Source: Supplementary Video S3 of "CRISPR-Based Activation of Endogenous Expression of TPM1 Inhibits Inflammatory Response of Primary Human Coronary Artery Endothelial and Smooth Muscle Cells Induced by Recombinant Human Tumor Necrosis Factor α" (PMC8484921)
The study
The authors culture primary human coronary artery endothelial cells, treat them with recombinant human TNFα (a proinflammatory cytokine, made in HEK293 cells), and examine the actin cytoskeleton, cell junctions, adhesion and migration. They also test what changing expression of the tropomyosin gene TPM1 does to the response.

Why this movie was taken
It is the open-field migration assay, with unmodified cells. Cells were grown to confluence inside a culture insert; the insert was then removed, leaving the edge of the cell layer facing an empty surface. Label-free phase contrast, 10x air objective, live at standard culture conditions; no fluorescent marker. Two panels: top, control (CTRL), complete growth medium; bottom, the same medium with 100 ng/ml TNFα. In the first frame the cell layer is on the right and the open field on the left. One image every 10 min for 24 h (144 frames). No clock or scale bar is visible in the frames supplied.

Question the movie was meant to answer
Does TNFα affect how the endothelial cells move into the open field, and their shape and arrangement as they do so?

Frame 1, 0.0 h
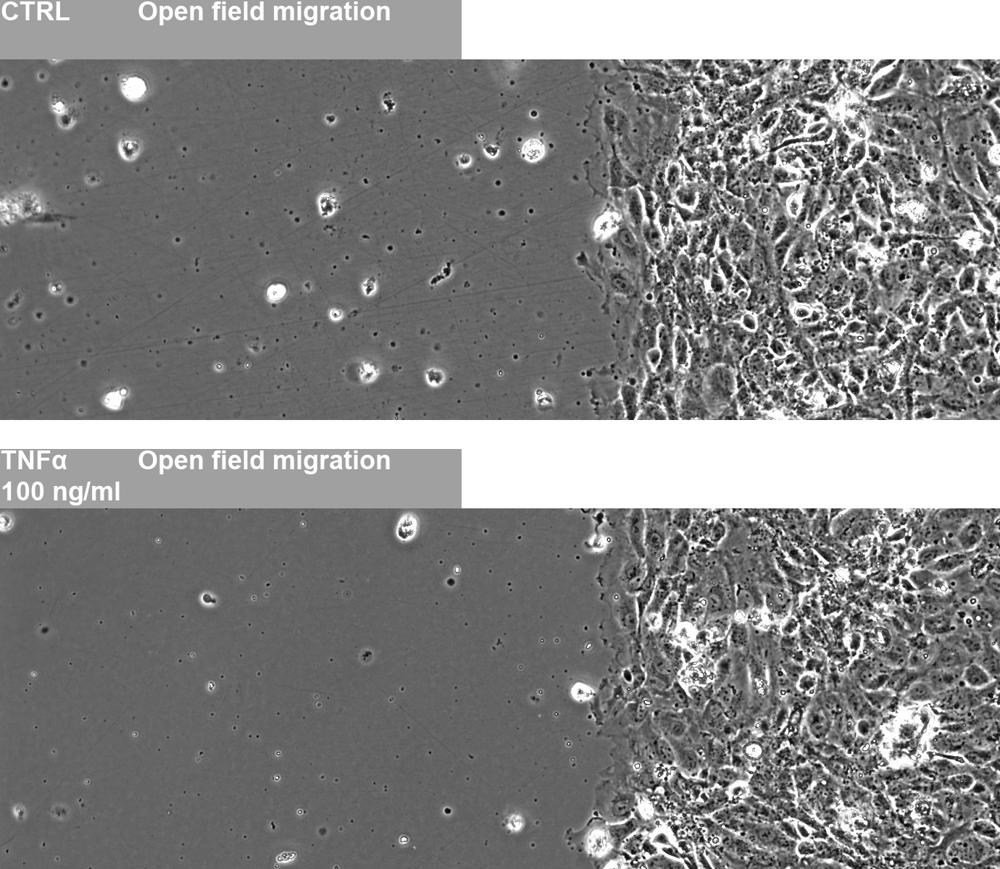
Coronary artery endothelial cells normally form a flat monolayer lining the vessel, held together by VE-cadherin junctions tied to actin, and at confluence crowding and contact restrain their movement. Removing the insert frees one side of the layer. Edge cells with free borders are expected to polarise, push out Rac- and Arp2/3-driven lamellipodia, grip the substrate through integrins and pull followers along through their junctions, much as endothelium repairs a denuded artery. TNFα, acting mainly through TNFR1, activates NF-κB and, in other endothelial studies, builds stress fibres and loosens junctions; the experiment asks whether this alters how cells advance, their shape and their cohesion.

At this point both layers are still compact and start from similar, nearly straight fronts. Inside, small cells are tightly packed, with bright phase halos suggesting thick, crowded bodies; several cells at the margin lie lengthwise along it, probably shaped by the insert wall. Thin, ragged lamellae already fringe both fronts, so edge cells have probably begun to spread. The TNFα layer shows no clear difference in shape or arrangement yet, making it a fair baseline, although packing varies locally. Rounded, refractile cells on the layers and in the open field are probably loosely attached or dying.

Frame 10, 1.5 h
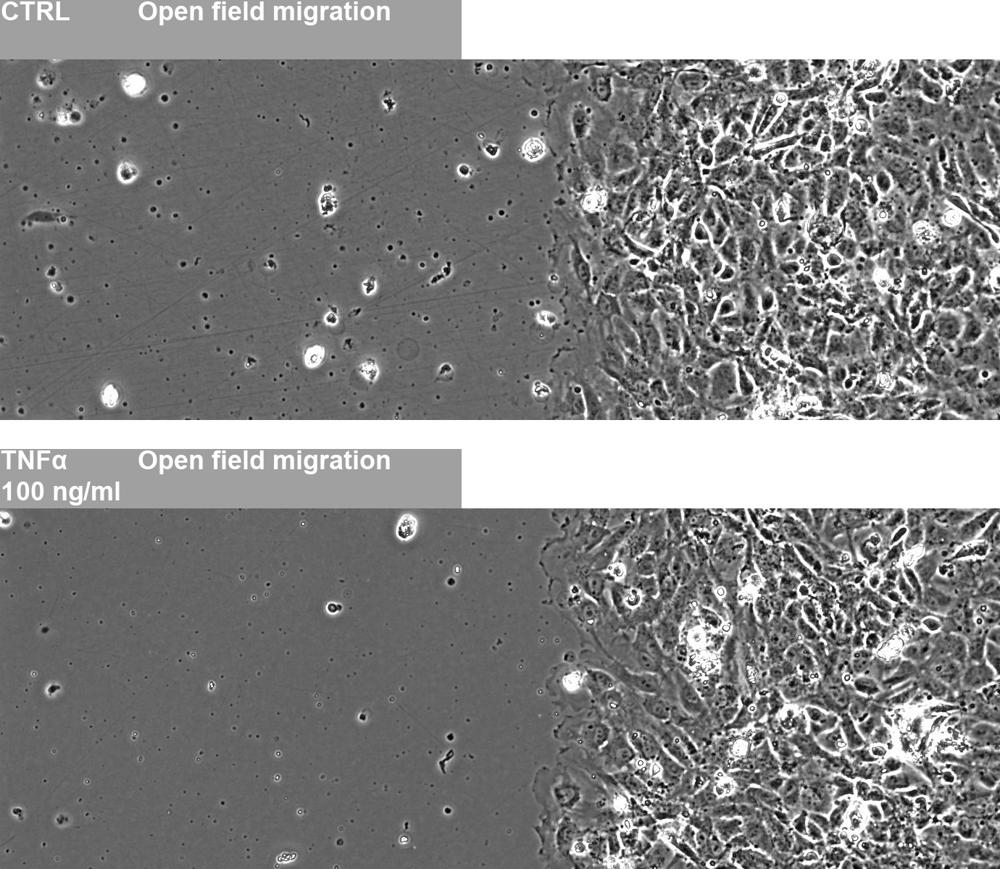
Edge cells in both layers have turned free space into directed movement: they flatten, spread thin lamellae over the bare surface and carry the front forward, by a similar distance with and without TNFα. The advance is gradual rather than a sudden release, as expected if repeated actin-driven protrusion and new integrin adhesion, not just elastic recoil of a crowded sheet, move the edge. Nuclei now sit further forward, so cell bodies are following their lamellae.

The rows just behind the margin are also flattening and losing their bright halos, so crowding is easing from the front backward while deeper cells stay packed. Several cells that lay along the margin have tilted toward the field, probably pulled through junctions by the cells ahead. No front cell has broken away in either layer.

The TNFα front is slightly more scalloped, with broad lamellae, but this lies within local variation. TNFα-driven changes in gene expression may need longer to alter shape or cohesion.

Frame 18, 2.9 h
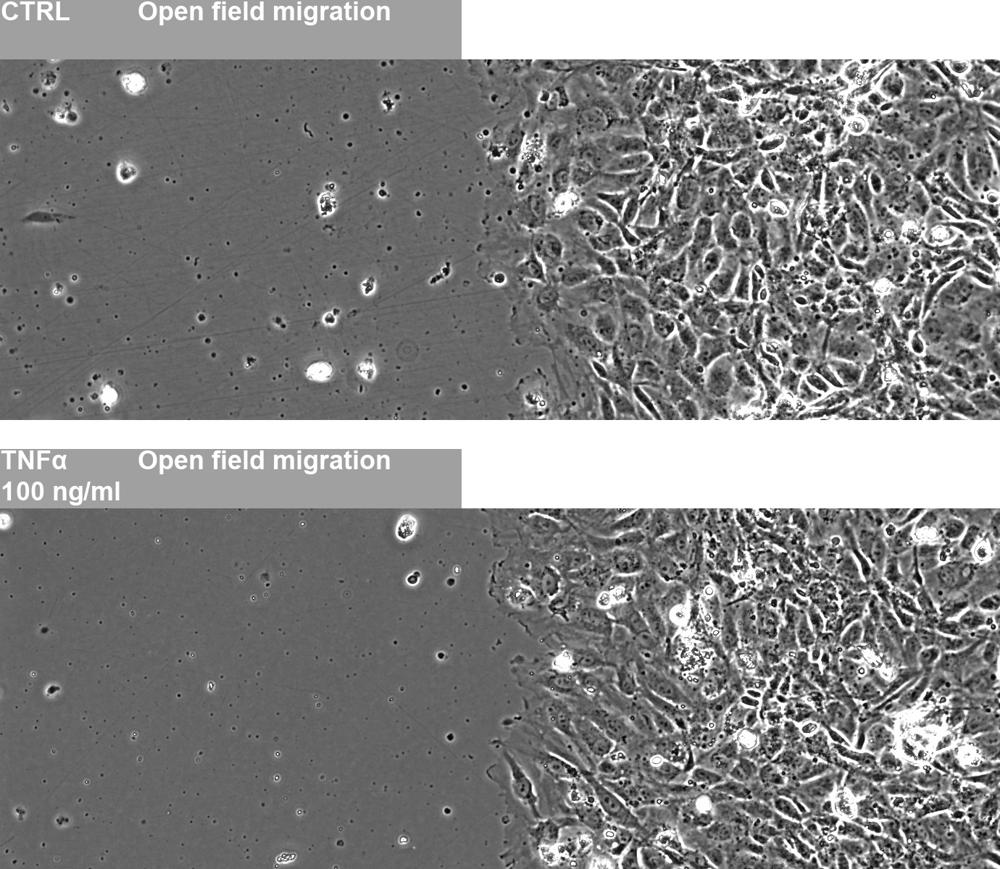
Both layers keep advancing as connected sheets, and the main pull on cell shape comes from the front: leading cells have carried their lamellae roughly one more cell length into the field, by a similar distance with and without TNFα. Deeper cells have moved much less. In the TNFα layer, rounded clumps resting well behind the edge have barely shifted, so the rows between must be spreading and stretching, not sliding forward as one block. Flattening has reached further back in both layers.

A difference in arrangement may be starting. Many TNFα cells behind the front are spindle-shaped and lie side by side, pointing toward the field, whereas control cells there are more polygonal and mixed in direction. TNFα-driven stress fibres could favour such elongation, but some of these cells were already slender at 1.5 h and local traction could also align them, so the link is tentative.

Neighbours remain in contact, with no leader cell escaping. The control sheet has also reached rounded cells that lay just ahead of it.

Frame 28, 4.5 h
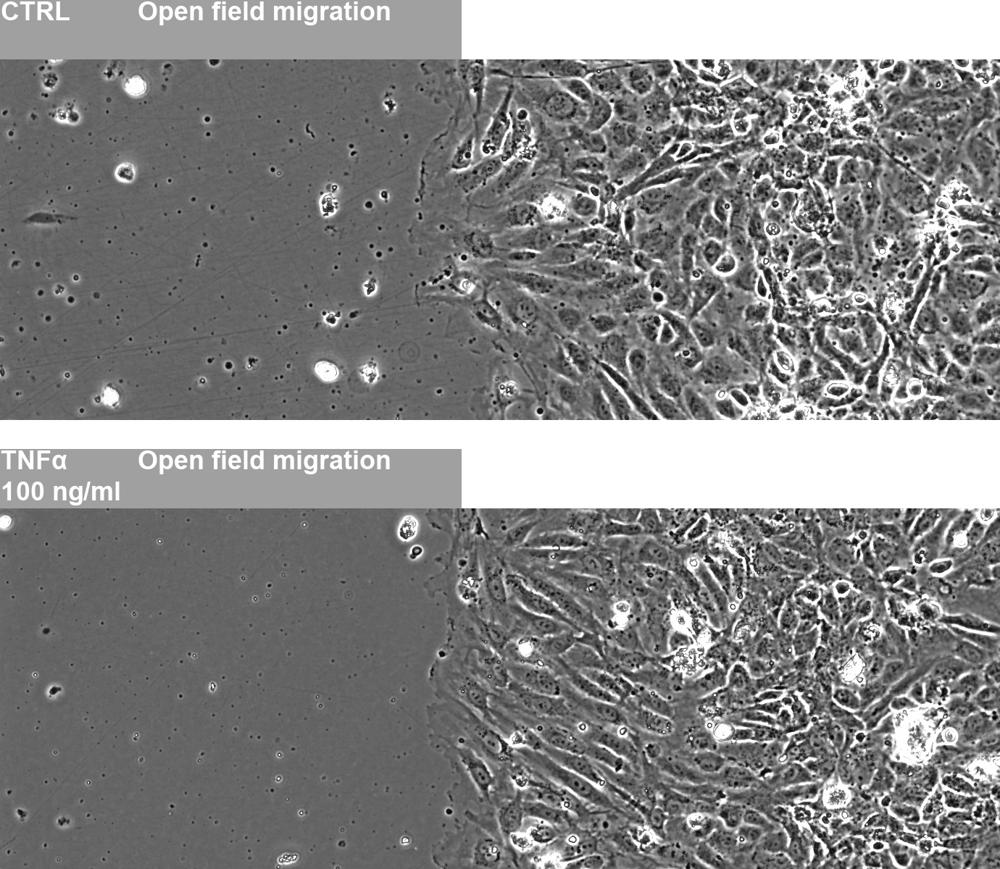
Pulling from the front is now aligning cells several rows deep. Both fronts gain a similar further distance in small steady increments, so TNFα still does not clearly change speed. Behind the TNFα front, spindle-shaped cells form a broad, nearly parallel array slanting toward the field. Two rounded cells riding on this sheet move forward, the one nearer the edge farther, while deeper clumps stay put; followers are therefore being stretched along a gradient of movement.

Control cells are elongating too, which weakens the 2.9 h suggestion that spindle shape marks TNFα treatment: a fan of slender cells converges on a forward bulge in the front, while the sheet on one side of it lags. The remaining difference is extent, with alignment more uniform under TNFα and patchier in control. Stress fibres could reinforce that alignment, but actin is not visible here. Deep cells in both layers continue to flatten, and both fronts remain connected.

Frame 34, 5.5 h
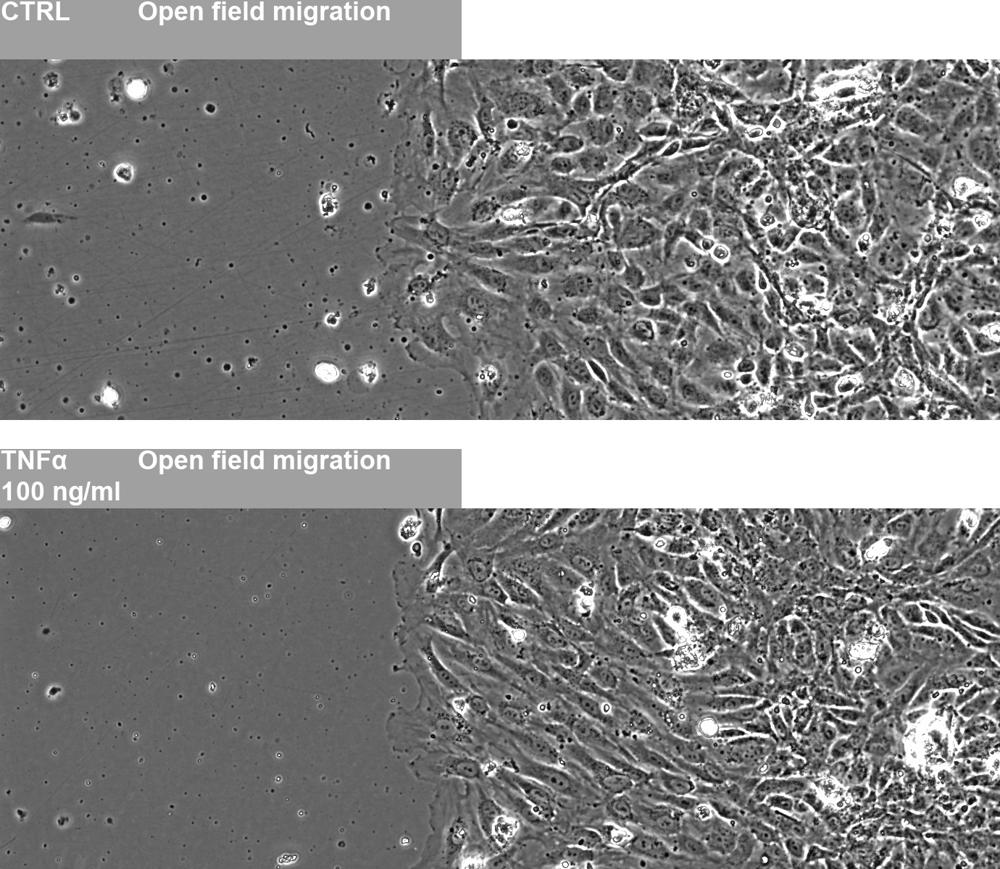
Both sheets keep advancing by a similar distance, so TNFα still shows no clear effect on speed, but each front now moves unevenly along its length. In control, spreading cells beside the forward bulge have largely filled the lag noted at 4.5 h, although the sheet still trails farther along the edge. The TNFα front has gained broad lamellar lobes with recesses between them, and one stretch has hardly advanced. Local differences in protrusion and adhesion, held in check by intact junctions, probably explain this in both layers.

The parallel TNFα array persists and now reaches the leading rows. Control cells keep their fan behind the bulge, but several slender cells elsewhere near the edge have broadened, so elongation there looks more transient.

One correction: the rounded cell farther from the TNFα edge now moves more than the nearer one, so these riders do not show a simple gradient of movement. Deep cells continue to flatten and rearrange in both layers.

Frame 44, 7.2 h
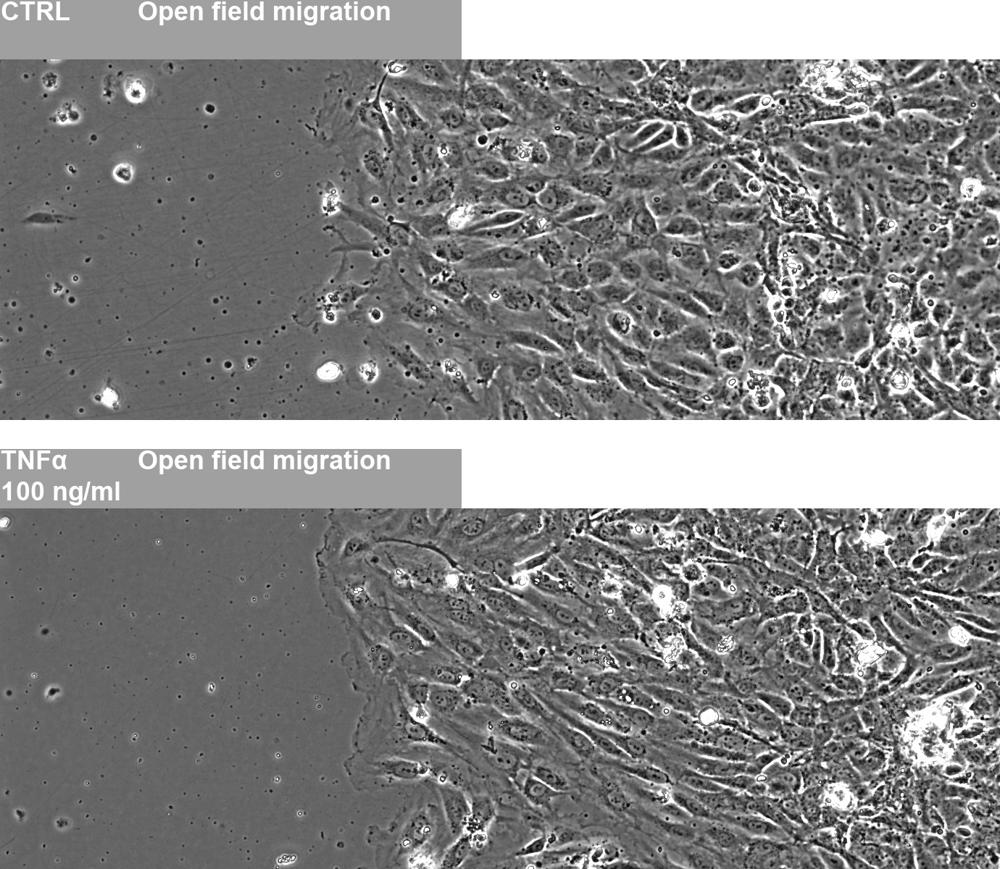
Both sheets advance again by a similar distance, so TNFα still shows no clear effect on speed. What stands out is how the TNFα layer moves: two rounded cells riding several rows behind its edge have moved steadily forward, almost as far as the front, and the one nearer the edge also shifted sideways along the slant of the spindle array. Deeper riders barely moved. The front rows are therefore probably migrating along their own long axes as a coherent stream, with most of the stretching in the rows behind. In control, two riders at similar depth differ: one moves forward in the fan while the other stays put, which suggests patchier transport, unless that one is loosely attached.

Control leading cells now extend narrow processes with recesses between them and meet rounded cells in the field. The TNFα edge keeps broader, more continuous lamellae. Control followers are also orienting toward the field, narrowing the difference in alignment, though TNFα cells look more slender. Both fronts remain connected.

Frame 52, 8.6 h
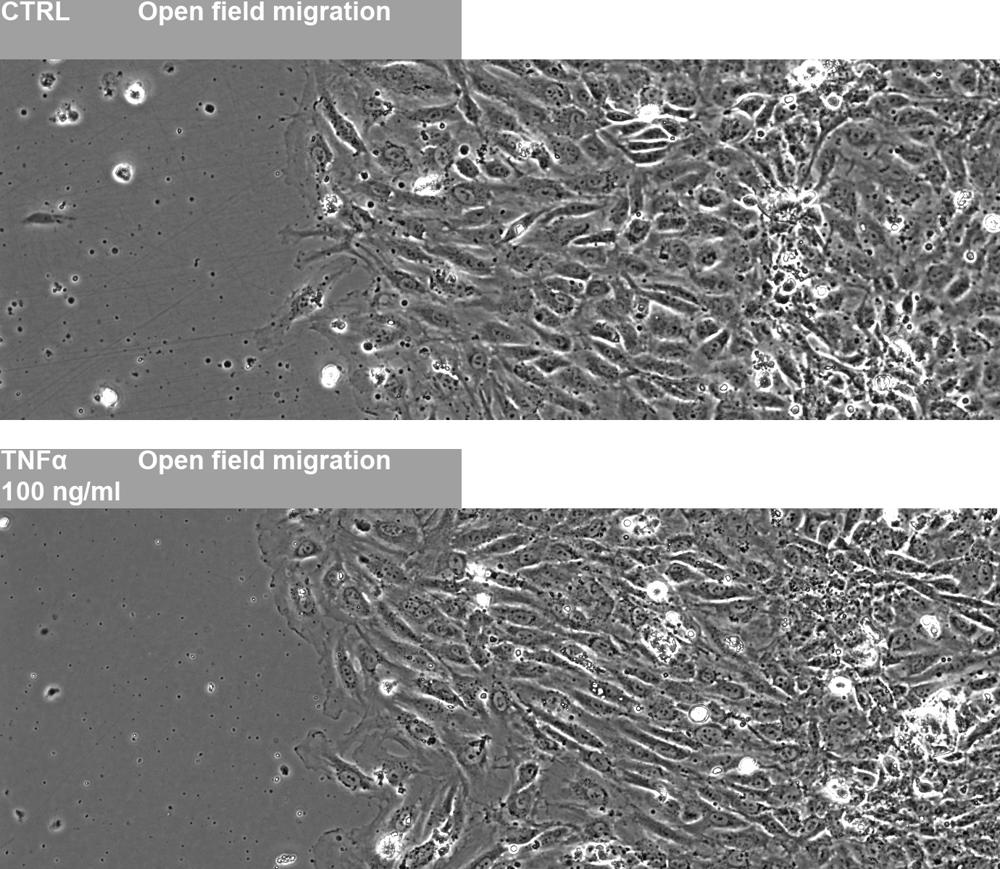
Front cells keep the sheets advancing, but movement is becoming more individual within them. In control, a leading cell has pushed well ahead of a deep recess and remains linked to its neighbours only by slender processes and thin lamella, the nearest yet to a leader breaking free. The TNFα edge keeps broad lamellae and gains slightly more ground along part of its length, but with such uneven edges this is not yet a convincing speed difference.

Behind the TNFα front, one cell retracts a long, thin tail, probably through actomyosin contraction and release of rear adhesions. Two rounded riders there converge, one moving backward, so my 7.2 h reading of riders as tracers of a coherent stream was too simple. The slanting spindle array nevertheless persists.

Deep in both layers, granular strands gather into rough foci, with some neighbouring cells pointing toward them. Local contraction is a plausible cause, though debris may contribute; because control does this too, TNFα is not required.

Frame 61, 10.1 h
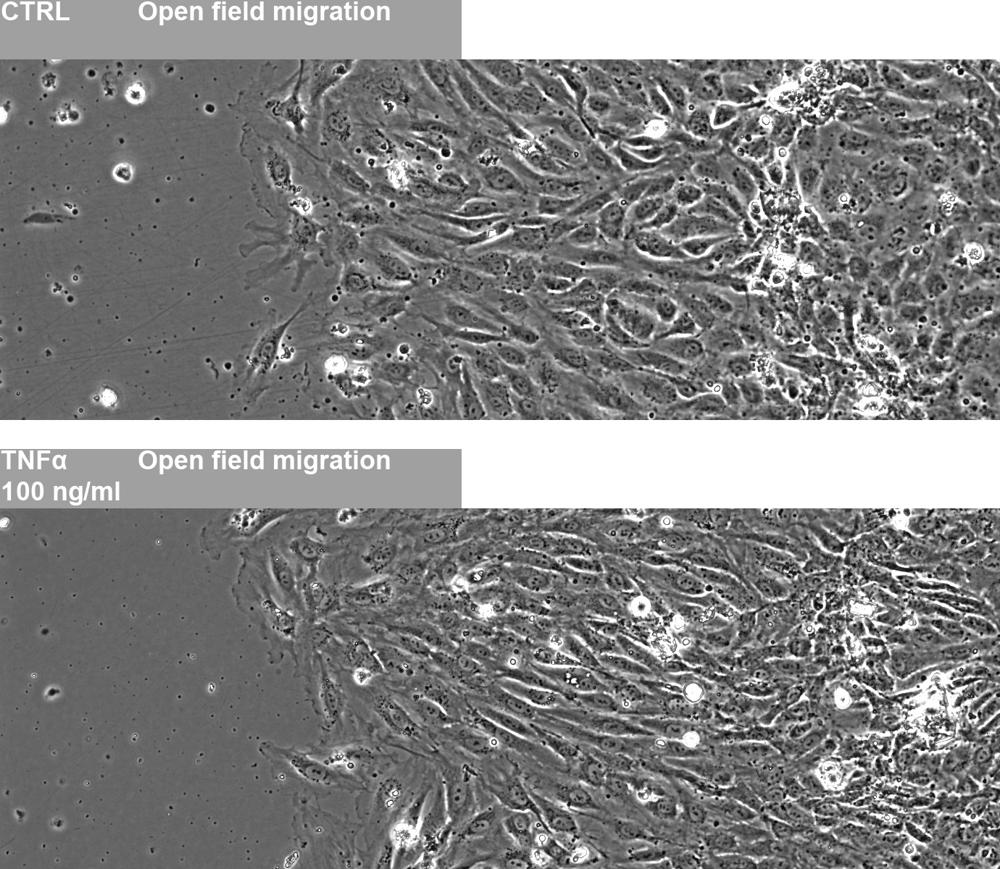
One control leader has now all but escaped its sheet, the clearest loosening of edge contacts so far, and it happens without TNFα. The cell linked at 8.6 h moves farther ahead and trails a tapered tail toward its former neighbours, with no clear bridge left by 10.1 h. Its traction has probably overcome its junctions; a very thin lamella could still connect them. Another control front cell extends several finger-like protrusions.

Both fronts gain a similar distance, so the slight TNFα lead noted at 8.6 h has not grown. TNFα front cells keep broader lamellae, though some now lie along the edge, and spindle-shaped followers converge on a focus just behind it, probably drawn together by local tension.

Of two deeper TNFα riders, the rear one moves forward about as far as the front while the other mainly shifts sideways, again suggesting local streams. Deep control cells spread around condensing granular foci; the large TNFα clump also tightens but stays nearly fixed.

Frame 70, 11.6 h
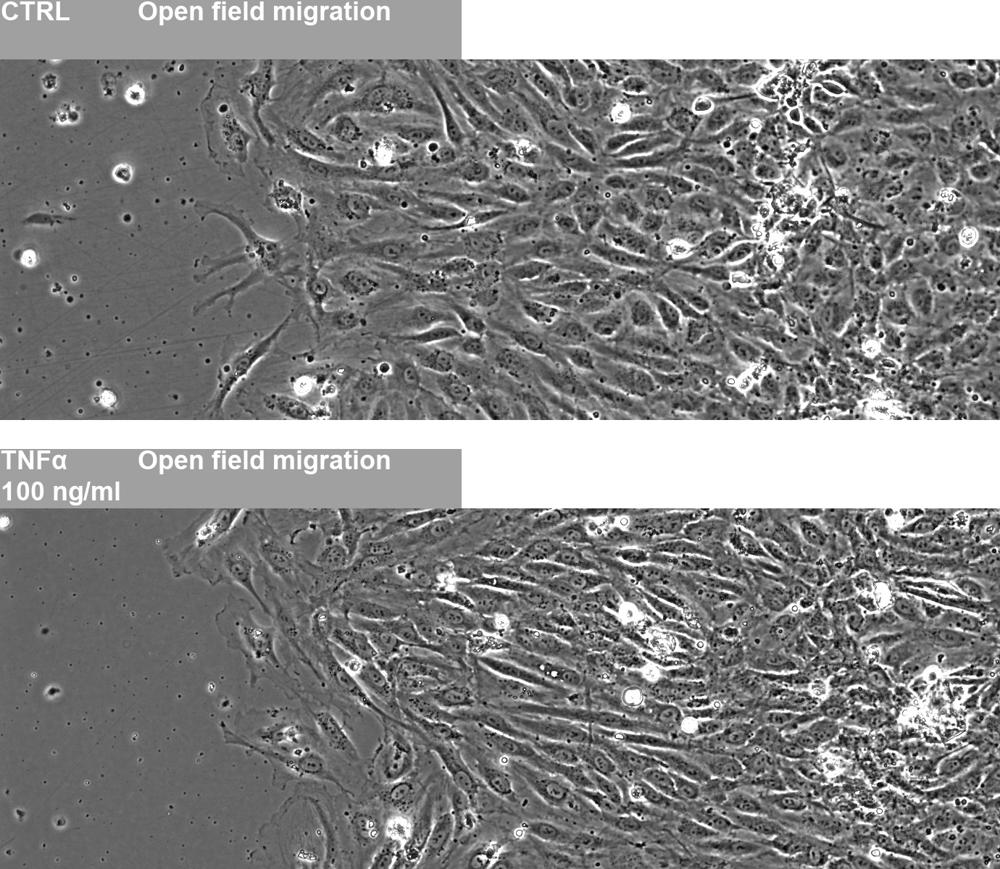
Front cells carry both sheets forward by a similar distance again, but the edges do it differently. In control, the fingered cell lengthens its protrusions into long, curved branches as its body follows and its rear stays near the sheet. Its neighbour on one side spreads a broad lamella, leaving a recess between them. Branches gripping at several separate points could explain this shape. The 10.1 h reading of an almost escaped leader was probably too strong: the sheet has advanced at least as far as that cell, and its tail lies close to the edge again.

TNFα edge cells first stretch into a chain along the margin, then by about 11.4 h spread outward into lobes, suggesting protrusion won over tension along the edge. Spindle followers stay densely parallel.

One TNFα rider travels farther than the front while a neighbour mainly shifts sideways, so riders do not report bulk sheet speed. Deep control rosettes open and flatten as crowding eases.

